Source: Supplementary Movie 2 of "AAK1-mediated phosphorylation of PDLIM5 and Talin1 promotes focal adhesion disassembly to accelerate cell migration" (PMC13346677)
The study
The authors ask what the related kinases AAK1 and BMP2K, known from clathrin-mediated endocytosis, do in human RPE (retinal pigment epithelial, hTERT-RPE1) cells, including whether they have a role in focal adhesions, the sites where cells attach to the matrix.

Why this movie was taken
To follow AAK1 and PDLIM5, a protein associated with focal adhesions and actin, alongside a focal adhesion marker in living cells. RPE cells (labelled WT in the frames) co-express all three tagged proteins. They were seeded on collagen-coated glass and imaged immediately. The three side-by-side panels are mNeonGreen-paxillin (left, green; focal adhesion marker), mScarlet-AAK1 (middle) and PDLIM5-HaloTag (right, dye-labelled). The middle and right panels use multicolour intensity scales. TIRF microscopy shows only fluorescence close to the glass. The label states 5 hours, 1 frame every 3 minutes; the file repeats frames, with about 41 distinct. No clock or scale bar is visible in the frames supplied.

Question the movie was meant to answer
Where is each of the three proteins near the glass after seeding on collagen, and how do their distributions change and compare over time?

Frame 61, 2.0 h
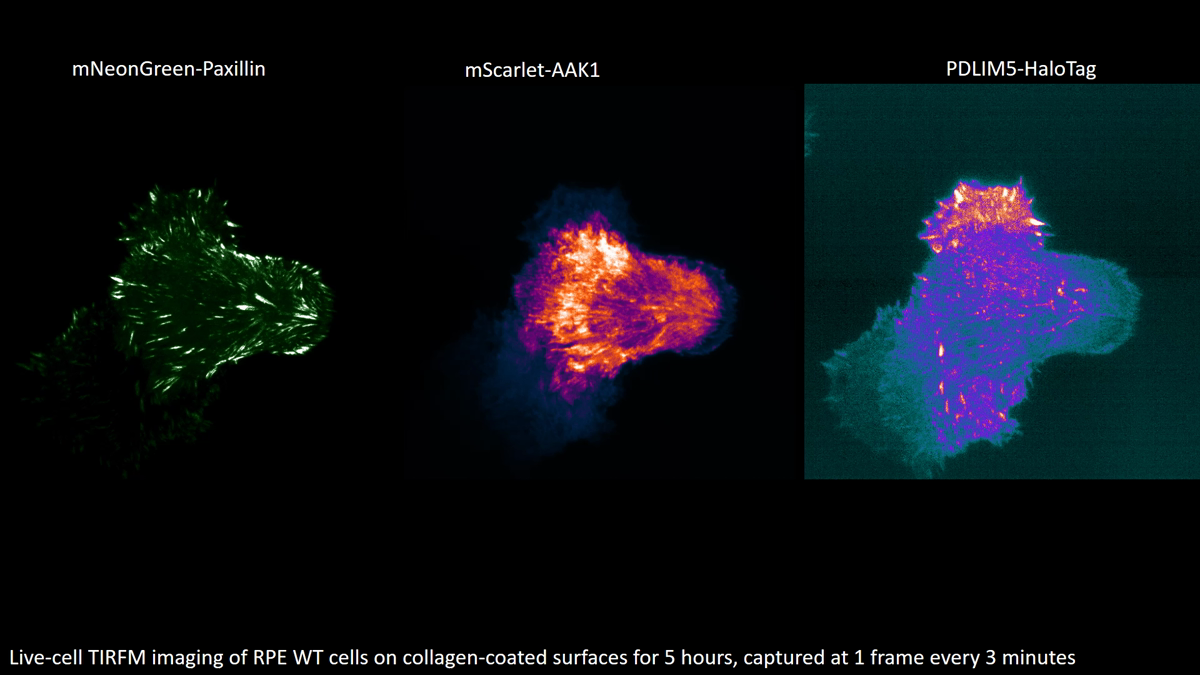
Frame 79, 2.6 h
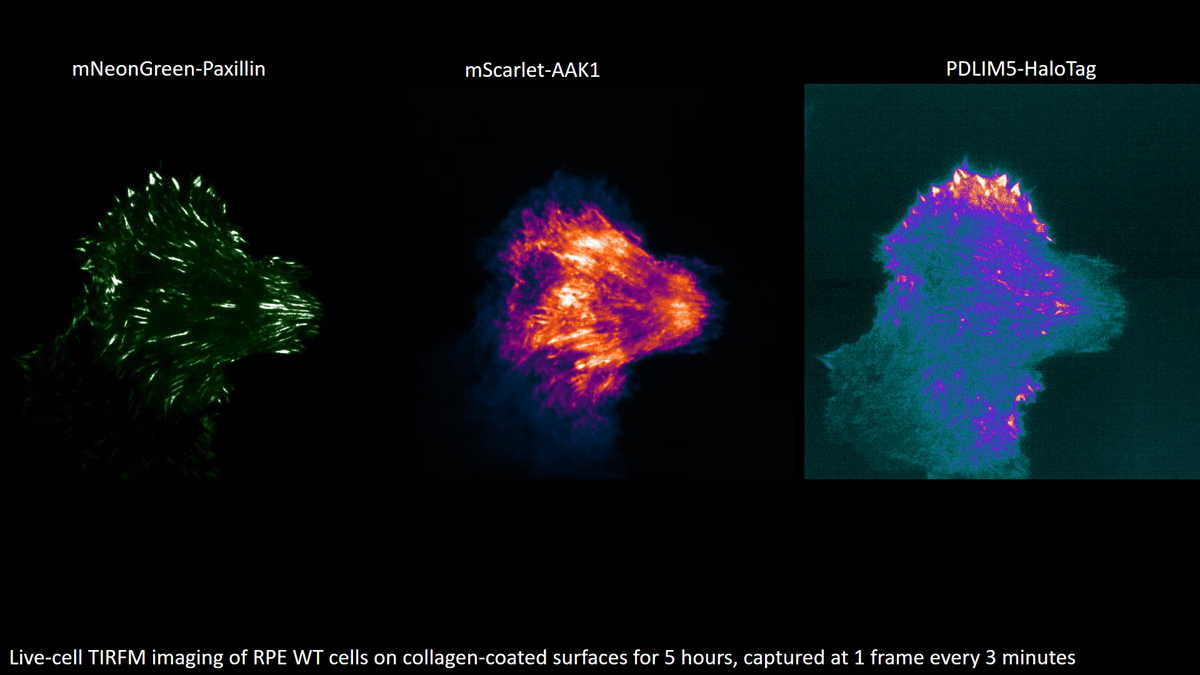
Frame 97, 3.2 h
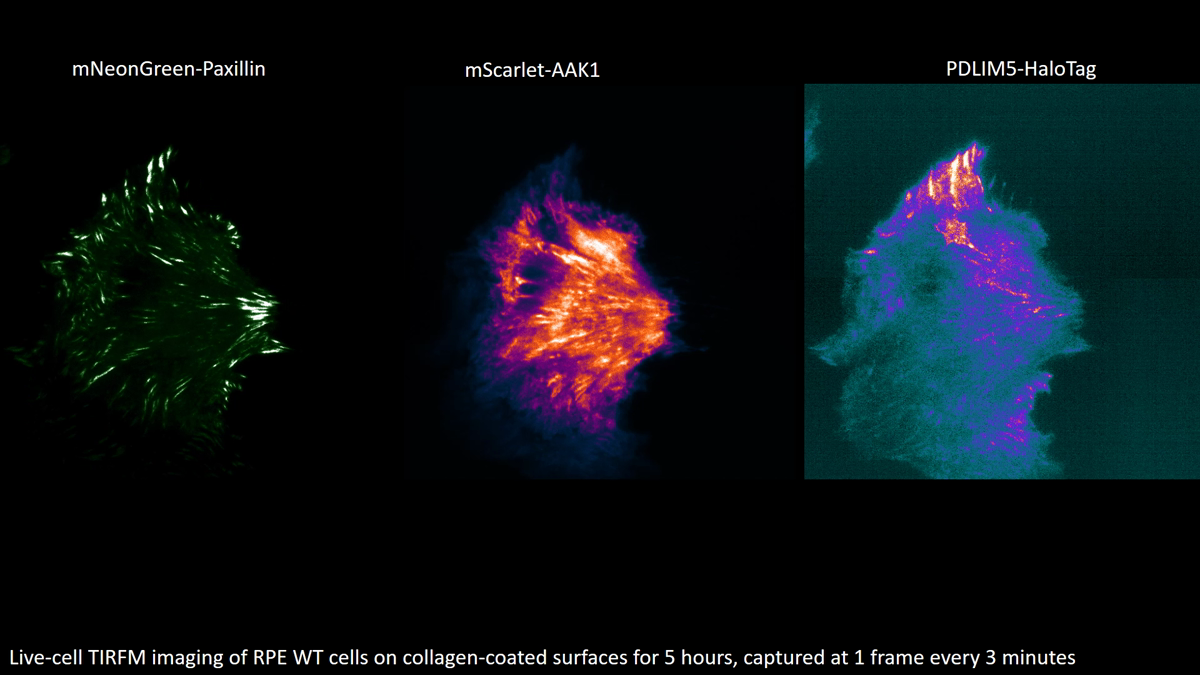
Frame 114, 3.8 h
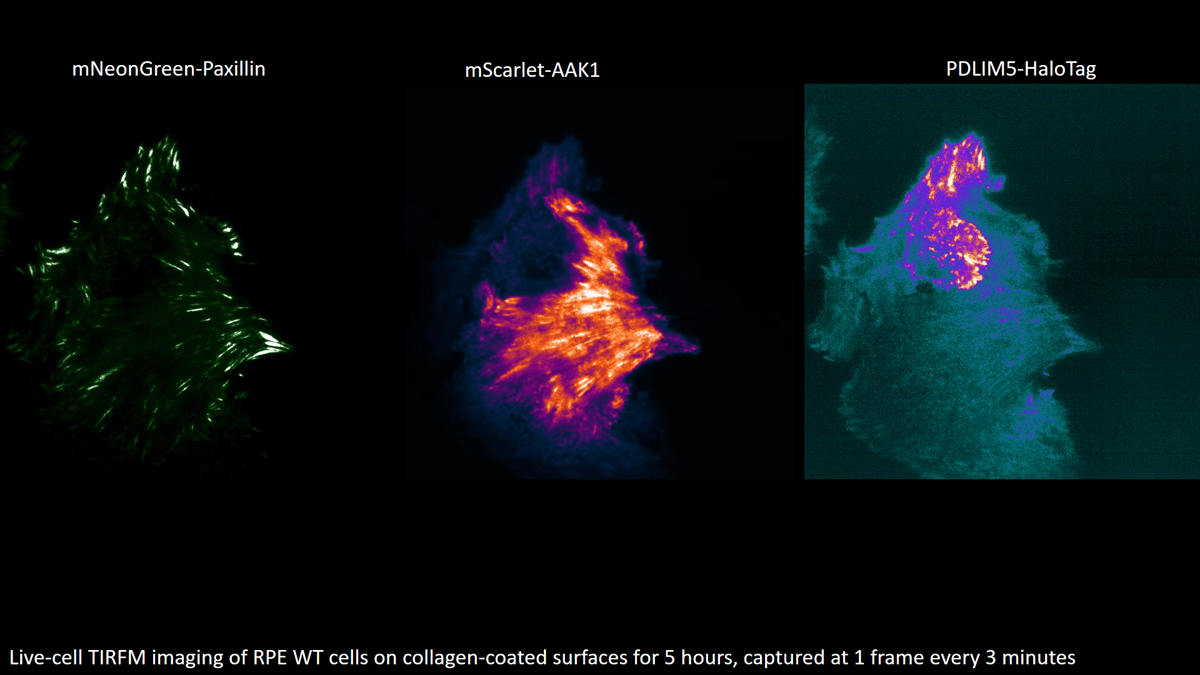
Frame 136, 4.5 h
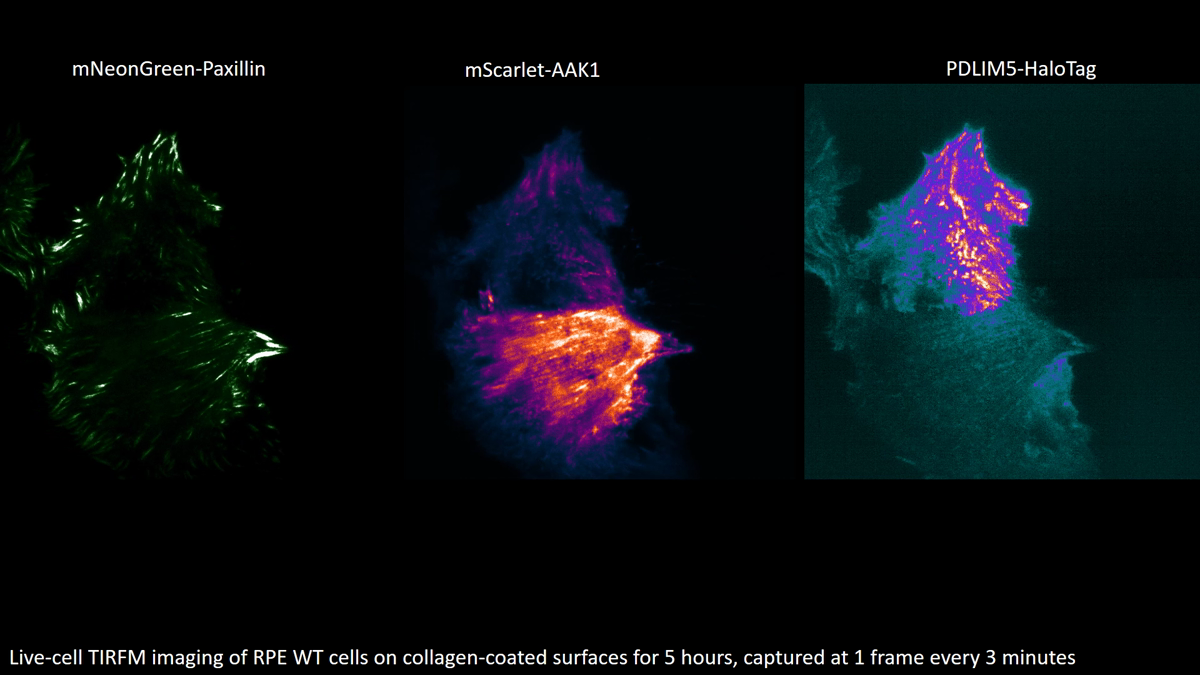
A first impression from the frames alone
AAK1 trails paxillin and outlasts it, while PDLIM5 leads. The earlier notes record that AAK1 streaks best match where paxillin stood about 8-17 minutes before, while PDLIM5 better matches plaques about to form and leaves sooner. The sheets agree in general character: AAK1 fibres continue to follow the plaque axis as individual paxillin streaks shift or fade. A sequence of PDLIM5, paxillin, then AAK1 would separate an assembly-linked protein from one linked to old or disassembling adhesions. AAK1 phosphorylates the endocytic adaptor AP2, so late arrival could mark integrin retrieval (inference). The background predicts no order. Simpler explanations are membrane staying close to the glass after paxillin leaves, or slower-changing AAK1 fibres. The delay weakens in the last hour.

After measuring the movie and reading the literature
AAK1 lingers at cell adhesions, as already published
In one recording of spreading cells, AAK1 peaks later than paxillin at 75 of 110 adhesion sites, which is the paper's own published result; PDLIM5 coming first is much weaker (66 of 110), and the delay is shorter than first claimed.

Focal adhesions are built, held and dismantled as cells spread. The first reader proposed that PDLIM5 reaches them first, paxillin next and AAK1 last, and guessed that AAK1 marks integrin retrieval.

Two parts do not hold as stated. First, the complete order is seen in only 45 of 110 plaques, and 9 of 31 in the AAK1-rich cell. In that cell PDLIM5 is earlier than paxillin in 15 of 31, no better than chance, and if plaques are found by AAK1 instead of paxillin the PDLIM5 lead reverses (33 of 82). Second, the delay is overstated. Pixel correlation is best at zero lag in 19 of 23 timepoints, and 8-17 min comes from stretching the clip over 5 h; Fig. 6a labels, matched by eye, make it about 85-105 min. One or two frames are therefore about 3-6 min.

The AAK1 part holds, for this one recording. Ring-subtracted AAK1 is later than paxillin in 75 of 110 plaques (0.071 of lifetime [0.040, 0.103]) and 21 of 31 in the AAK1-rich cell; it stays when seeded on AAK1 (58 of 82) and for plaques that hardly move (39 of 55), and displaced footprints show no trend. The authors' magnified adhesion, one site from the same recording, shows AAK1 peaking 13-14 steps after paxillin. There is no independent repeat.

The cause was not tested. No membrane, actin or AP2 marker is in the movie. Over all plaques the surrounding AAK1 rises late too, and the plaque is not later than its ring (59 of 110), which leaves room for a general local rise; in the AAK1-rich cell the plaque is later than its ring (21 of 31). The paper's BFP, WGA and PH-domain probes do not enrich at adhesions, though as single images. AAK1's inward tail and longer persistence keep a slow stress-fibre pool possible. Integrin retrieval through AP2 is unsupported, and the authors argue against it.

None of it is new. That AAK1 peaks as disassembly begins is in the abstract, plotted from 823 adhesions in Fig. 6c, shown in Fig. 6b and drawn in Fig. 7f. The nearest other paper opened, PMC6706699, concerns AAK1 at clathrin-coated pits. What remains is a corrected clock and per-plaque counts showing how variable the published average order is. A lifetime alignment with membrane and actin markers beside AAK1 would separate the rivals.

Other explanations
1) Slow AAK1 on stress fibres behind plaques. For: inward tail 0.49 vs 0.30 outward, longer persistence, AAK1 beside Lifeact fibres in Fig. 5c, AAK1 drawn on actin in the paper's own model Fig. 7f. Against: lag survives ring subtraction and fixed footprints, and is at least as large in still as in sliding plaques (0.092 vs 0.051 over all). No actin channel, so untested. About 33% as main cause.
2) Membrane close to the glass, or a general local AAK1 rise. For: ring AAK1 also late over all plaques (65 of 110; 0.049 [0.003, 0.093]) and plaque not later than ring (59 of 110). Against: in the AAK1-rich cell the ring is not late (15 of 31) and the plaque is later than the ring (21 of 31; 0.076 [0.003, 0.140]); the paper's BFP, WGA and PH controls do not enrich at adhesions, but they are single images, not time courses. The needed test, a membrane marker in the same movie, cannot be run. About 9%.
3) Integrin retrieval through AP2 (reader's inference). No AP2 channel; the paper argues for a non-endocytic role excluding AP2mu. About 3%.
4) For the PDLIM5 lead only: PDLIM5 decline (0.35 to 0.135 in the AAK1-rich region) and choice of seed channel. Strong, since the lead reverses with AAK1 seeding.

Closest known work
PMC13346677 (opened, source): same movie and same average order; what is left here is bookkeeping only (time base, per-plaque counts, seed-channel dependence of the PDLIM5 lead). PMC6706699 (opened): AAK1/AP2 phosphorylation timing at clathrin-coated pits in RPE cells; passages read concern pits, not adhesions. Abstract only, not opened: PMC6639384 (adhesion protein dynamics by location), PMC4935953 (sequential kinase activity and adhesion assembly), PMC10641178 (endocytosis-coupled adhesion turnover).

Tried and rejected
Rejected: best match at a 1-2 frame delay (lag 0 in 19 of 23); a PDLIM5 lead as a property of the AAK1-rich cell (15 of 31) or one independent of seeding (reversed, 33 of 82); a whole-cell time trend or panel offset as the source of the AAK1 lag (displaced footprints; alignment). Not settled: sliding plaques in the AAK1-rich cell (10 of 15). Plaques share a few cells in one recording, so bootstrap intervals treat them as more independent than they are. Intensities come from inverted display colours of compressed video; only relative timing is used.

